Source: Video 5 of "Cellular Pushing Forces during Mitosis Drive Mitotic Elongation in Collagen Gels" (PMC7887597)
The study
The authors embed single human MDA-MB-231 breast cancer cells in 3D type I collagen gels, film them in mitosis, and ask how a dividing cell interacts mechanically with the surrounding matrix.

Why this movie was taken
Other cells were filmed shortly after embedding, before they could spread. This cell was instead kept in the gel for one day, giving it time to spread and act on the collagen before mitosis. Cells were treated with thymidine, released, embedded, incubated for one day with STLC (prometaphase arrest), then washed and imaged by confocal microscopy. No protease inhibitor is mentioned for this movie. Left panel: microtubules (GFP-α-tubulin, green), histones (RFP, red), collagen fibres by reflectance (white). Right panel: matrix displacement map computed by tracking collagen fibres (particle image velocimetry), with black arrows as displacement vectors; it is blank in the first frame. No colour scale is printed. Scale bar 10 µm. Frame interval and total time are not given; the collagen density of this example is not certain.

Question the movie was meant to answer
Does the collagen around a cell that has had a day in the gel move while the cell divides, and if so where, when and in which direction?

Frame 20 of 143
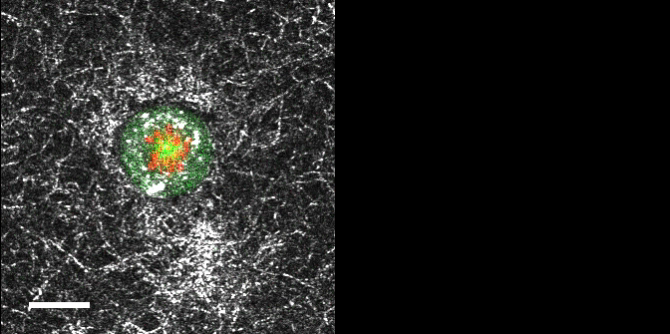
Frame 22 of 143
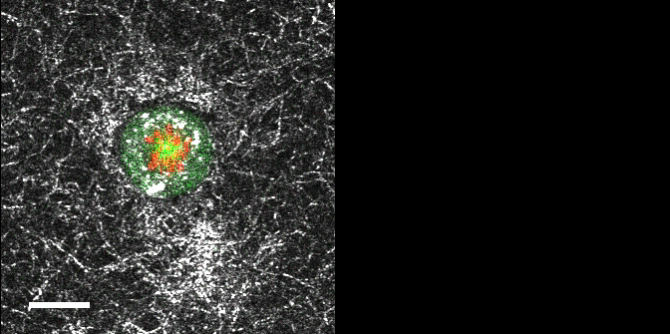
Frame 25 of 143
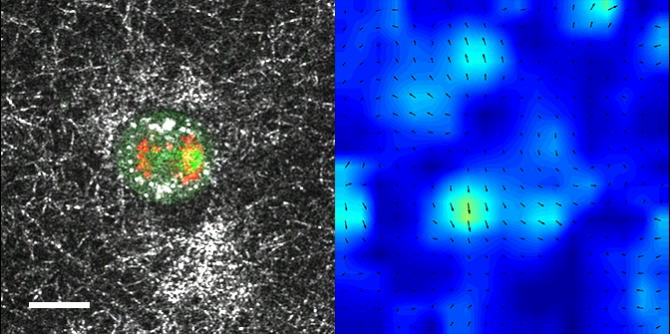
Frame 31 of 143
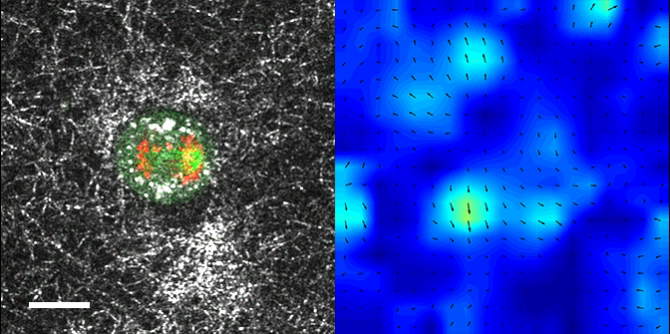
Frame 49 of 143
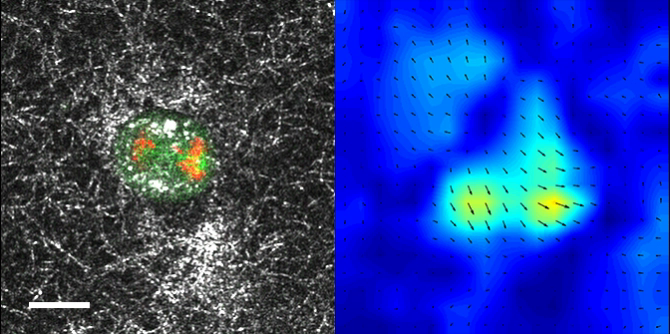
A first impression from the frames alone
Outward matrix motion nearly all round the cell precedes elongation. Seen: at the first anaphase image the cell is still nearly round, yet fibres are already displaced outward on most sides, with mapped patches below and to the upper left rather than only at the poles. Half or more of the final displacement near the poles is present by then. Inference: axial elongation cannot explain it. Two untested options are swelling or stiffening during bipolar spindle recovery, and passive relaxation of collagen the cell had pulled in during its day in the gel, as residual adhesions let go. In the second case the outward motion would be release of prestress, not a push. The cell's 1 µm shift and a focus change remain ordinary explanations.

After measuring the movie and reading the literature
Collagen sits further out before cell visibly lengthens
In one cancer cell kept for a day in collagen, the surrounding fibres sit on average about a tenth of a micrometre further out by the first image of chromosome separation, before the cell has clearly lengthened, but a change of focus after the first image explains this about as well as real movement.

The tests that would settle this cannot be run on these files: focus-corrected stacks, a cell-free gel, cells held in STLC, or removal of the cell. What follows concerns one cell and one pair of images.

The movie contains six different images. Between the first (prometaphase, monopolar spindle) and the second (early anaphase) the chromosomes part, but the outline lengthens by only 1.7% and the cell slides about 1 um downward.

I tracked the collagen independently. Fibres near the cell lie on average 0.11 um further out, fading with distance. Circles elsewhere in the gel average zero and never exceed 0.05 um. The method recovers a planted outward field and finds almost none in planted speckle. The mean outward shift is therefore there. 'Nearly all round' is weaker: it is large above, at upper left and at lower right, and small below and at lower left, where a slight uniform dilation could account for it. 'Half or more at the poles' fails; at the left and right ends it is about a third.

Between images two and three the isotropic part grows by only 0.003 um; it then grows, mainly toward the poles. The early part is thus a jump relative to the first image, which is also sharper than the other five and poorly matched by the second even far from the cell. A focus step could produce that, with tilted fibres mimicking expansion. Against it, the shift persists as the match to the first image improves.

If the motion is real, contact pushing cannot explain the upper side: a gap is already present there, the cell moves away, and the collagen still shifts outward. At lower right the cell moved partly toward the collagen, so a push is possible. Two of two unspread cells filmed from metaphase lack the early step, but they began later in mitosis and in other gels. An unspread cell in Movie 1 does develop an isotropic part later, which speaks against its being special to remodelled gels. The only other one-day movie starts too late.

The authors plot this very map in Fig S6E, and their graphs show deformation at anaphase A with little elongation. The text read calls the motion axial. They find no significant volume change. Reduced matrix deformation and weak collagen grip in mitosis are known; late release is therefore plausible in kind but not demonstrated.

Verdict: the mean displacement is measurable; its cause is undecided between a focus step (about 45%) and real settling of the matrix (about 40%).

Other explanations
1. Focus or re-acquisition step, about 45%. FOR: image 1 differs from all others (far-field sharpness 49.4 against 36.6-38.8); largest decorrelation is between images 1 and 2 (.53 against .84 for 2 to 3); one jump, then .003; a dark void appears below the cell (grey 90 to 55). Radially tilted fibres could mimic a cell-centred expansion (inference). StackReg, used by the authors, corrects in-plane drift only (established knowledge). AGAINST: displacement persists as correlation recovers; outline hardly changes; the better-matched vectors agree on the sides they cover. A long unfilmed interval would also lower correlation.
2. Swelling or stiffening in spindle recovery, about 8%. FOR: area +2.4%. AGAINST: the gap on the upper side; no significant volume change across stages in the authors' 1 mg/ml gels (Fig 4B).
3. Early elongation or spindle push, about 5% for the isotropic part. Long axis +1.7%; quadrupole .069 is within its null maximum of .078. It fits the later growth at the poles.
4. Matching noise, scale change or drift for the whole effect, about 2%. A small uniform dilation does contribute about .03 um.

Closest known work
Nearest opened: PMC4872764 (passages). HT1080 and MDA-MB-231 in collagen, reflectance imaging with PIV; matrix deformation decreases as a cell approaches mitosis and is small during it. Same: cell line, gel, method, weak mitotic matrix interaction. Differs: displacement between successive frames, elongated divisions, no outward recovery after STLC in the passages read. What would be left as new is only the direction and timing: a near-isotropic outward shift after STLC release and before elongation, in one cell.
PMC10104879 (passages): STC-arrested mitotic HeLa cells show negligible adhesion force to collagen I. It explains loss of grip but also weakens late release.
PMC2198941 (passages): volume minimal at metaphase, recovered by late cytokinesis, in BSC1 cells; a basis for swelling.
PMC4696517, PMC7423972 (abstracts only): mitotic rounding pressure.
Lesman et al. 2014 (cited in PMC4872764): 3D division and contractile forces; not found by search, not opened, and may be a closer precedent.

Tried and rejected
Uniform dilation as the whole cause: rejected, .08 um remains, though S and SW weaken. Matching noise: rejected for the mean (null circles, speckle, image swap). Apparent motion from cell pixels: rejected, segmented mask and fixed disc agree. Segmentation in the other movies caught the spindle rather than the whole body, so masks were dilated and shell radii set by hand; those areas are not used. Two scripts failed and were rewritten. Movies 1 and 6 cannot test the early step; their later isotropic terms are reported as evidence against specificity. Recovering z from the movie is not possible.

